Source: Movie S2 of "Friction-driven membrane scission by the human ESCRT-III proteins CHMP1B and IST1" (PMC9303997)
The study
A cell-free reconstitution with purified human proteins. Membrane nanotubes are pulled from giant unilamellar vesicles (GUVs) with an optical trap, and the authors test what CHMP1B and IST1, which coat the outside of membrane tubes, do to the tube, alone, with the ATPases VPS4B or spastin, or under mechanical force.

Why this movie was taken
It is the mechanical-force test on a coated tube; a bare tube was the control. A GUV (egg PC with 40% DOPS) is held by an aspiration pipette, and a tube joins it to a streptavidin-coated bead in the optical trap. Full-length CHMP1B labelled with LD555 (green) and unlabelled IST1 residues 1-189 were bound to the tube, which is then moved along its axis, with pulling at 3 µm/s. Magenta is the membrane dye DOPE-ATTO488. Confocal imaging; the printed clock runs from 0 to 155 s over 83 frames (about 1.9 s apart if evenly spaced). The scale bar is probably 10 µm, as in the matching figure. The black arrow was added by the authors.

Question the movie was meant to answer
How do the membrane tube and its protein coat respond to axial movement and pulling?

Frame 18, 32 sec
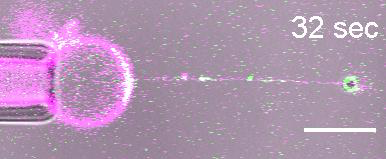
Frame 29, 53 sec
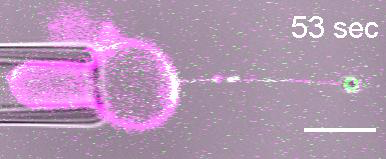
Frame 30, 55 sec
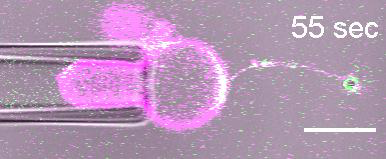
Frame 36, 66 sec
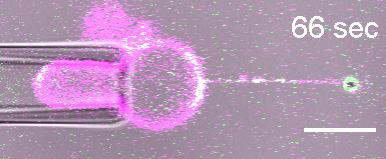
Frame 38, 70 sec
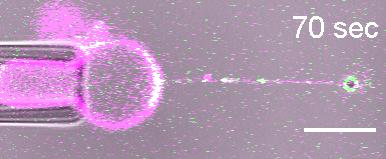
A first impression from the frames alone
Reversible, nearly affine stretching of a membrane tube with its coat, about threefold in length overall, with little sign of lipid exchange. Seen: landmarks keep their order and approximate fractional positions from about 16 µm (straight) to about 45 µm and back. Lipid and CHMP1B per length fall to about 60% of rest at full stretch and recover. Established: a bare tube lengthens by drawing lipid at near constant radius, and a bilayer tolerates only a few percent area strain. Inference: the tube changes radius at nearly fixed membrane area while the coat stays bound, so the CHMP1B-IST1 coat must tolerate large axial strain. It could do so by changing helical pitch and diameter, by opening gaps between short polymers, or by sliding of turns. A rigid helical scaffold does not predict this.

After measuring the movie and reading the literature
Protein-coated membrane tube stretches nearly evenly and reversibly
In one filmed tube carrying patches of the ESCRT proteins CHMP1B and IST1, all four marks on the tube spread apart and closed up nearly in proportion as it was pulled and pushed more than twofold, while its lipid thinned, which suggests that little lipid was exchanged with the parent vesicle.

When a bare tube is lengthened, lipid flows in from the vesicle and anything stuck to the membrane should stay put relative to the bead. In this one coated tube, four of four landmarks instead spread apart and closed up almost in proportion to tube length, in three of three pulls and in the measurable push. A proportional rule set on the first 14 frames predicts later positions to 4-6 pixels, against 22-47 for bead-fixed marks and 8-33 for vesicle-fixed marks. The straight tube changes 2.2-fold, about 20 to 45 µm; threefold needs the buckled tube. The neck span stretches less than the rest (exponent 0.78) and drifts.

Lipid per length falls nearly as one over length over the whole series (slope -0.83; -0.97 in a span without bright spots) and is the same when an earlier length is revisited. The phases are uneven: -0.94, -1.02, -0.72, and only -0.42 in the last fast pull, which has four frames. The bare control dims less over the whole tube, -0.24 overall and -0.32 or -0.50 at matched lengths. Beside the bead, however, the bare tube dims as well, up to -1.2 in its fast pull with wide intervals, so that window cannot tell the two apart. Lipid conservation is therefore likely but less secure than the landmark motion.

The simplest account, inferred and not tested here, is that the coat hinders lipid flow so that each segment roughly keeps its own membrane, narrowing when pulled and widening when pushed. This is the early elastic stage of friction-driven scission, known for endophilin tubes. The source paper proposes the same mechanism, shows slowed lipid on vesicles, plots only total extension and calls the coat rigid.

The first reader's claim that the coat must tolerate large strain is not forced. If patches stretched with the tube they would be clearly wider: three of three stay below the software-stretched prediction, and one narrows. But patch A does widen from about 2.1 to 2.9 pixels in the four longest frames, and the estimate for B is poor. Short stiff polymers moving apart fit best; a stretchable dim coat between them is not excluded. One continuous rigid scaffold over the whole tube is.

Missing tests: replicate coated tubes (movies S4-S7 not available), force, calibrated radius, FRAP along the tube, and electron microscopy of stretched coats. What is new beyond the known mechanism is modest: nearly even, reversible spreading of coat patches, in one tube.

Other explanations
1. The coat itself is a stretchable helix or mesh, about 20%. For: dim CHMP1B between patches thins and patch A widens in the 4 longest frames. Against: W narrows (3.25 to 2.0 px), B stays 1.2-1.6 px, and none reaches the stretched prediction. The dim coat could be unresolved short polymers moving apart; near the bead it is too dim to decide (slope -0.72 [-1.41,0.01]). Not excluded.
2. Ordinary refill from the GUV with patches fixed to material, about 3%: predicts bead-fixed patches; the error is 22-47 px against 4-6. The lipid slope alone would be weaker evidence, because the bare tube also dims, -0.24 to -0.50.
3. Partial refill together with stretch, compatible with the best explanation: neck span exponent 0.78, push 2 -0.72, pull 3 -0.42.
4. One continuous rigid scaffold over the whole tube, <3%: spans would not change. Single patches may be rigid.
5. Optical cause of the dimming (focus, tilt, sampling, clipping), about 15% as a large part of the lipid slope, <2% for landmark motion. For: bare near-bead windows dim too. Against: equal-length recovery and no steady broadening across the tube (rms 2.12, 1.69, 1.61, 1.58, 2.07 px). Clipping, 3% of pixels short and 0.3% long, flattens the slope.
6. Speed: the bare tube moved faster, which should hinder refill more; its faster pull does have the steeper slope (-0.50 against -0.32), so speed matters.

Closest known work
Nearest: PMC5576516 (Simunovic 2017, opened by passages). Same: scaffold friction impedes lipid influx, early elastic response, bare section thins on extension. Differs: endophilin, force readout, partial scaffold with a bare section; no tracking of several patches through a stretch-release cycle in the passages read. Left as new: near-proportional, reversible spreading of CHMP1B patches along one tube, and patches that mostly do not stretch with it. PMC9303997 (source, opened): same mechanism proposed, no span analysis. PMC12778047 (2026 review, opened by passages): scaffold blocks flow and creates an area deficit; describes CHMP1B-IST1 as resisting tube extension. PMC8033747 (opened by passages): CHMP2B stiffens vesicles, CHMP2A+CHMP3 leaves them deformable; not axial stretch of tubes. PMC7260177 (opened by passages): loose CHMP2A/CHMP3 helices on tubes; no stretch test in the passages read.

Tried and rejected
Rejected: bead-fixed and GUV-fixed landmarks; bleaching. The spot-free span shows that bright spots do not make the lipid slope. Whole-tube estimator on the bare tube gives -0.24, or -0.32 and -0.50 at matched lengths, so it does not manufacture -1 but is not flat. Withdrawn as evidence: the near-bead window, because the bare tube gives up to -1.20 there with wide intervals. Patch widening now has a sensitivity test: affine widening would have been seen in W and A; B is marginal; A widens partly in the 4 longest frames. The background-narrower first estimate on the bare tube also gave near-bead -0.47 and -0.97. A check failed on wrong image rows.

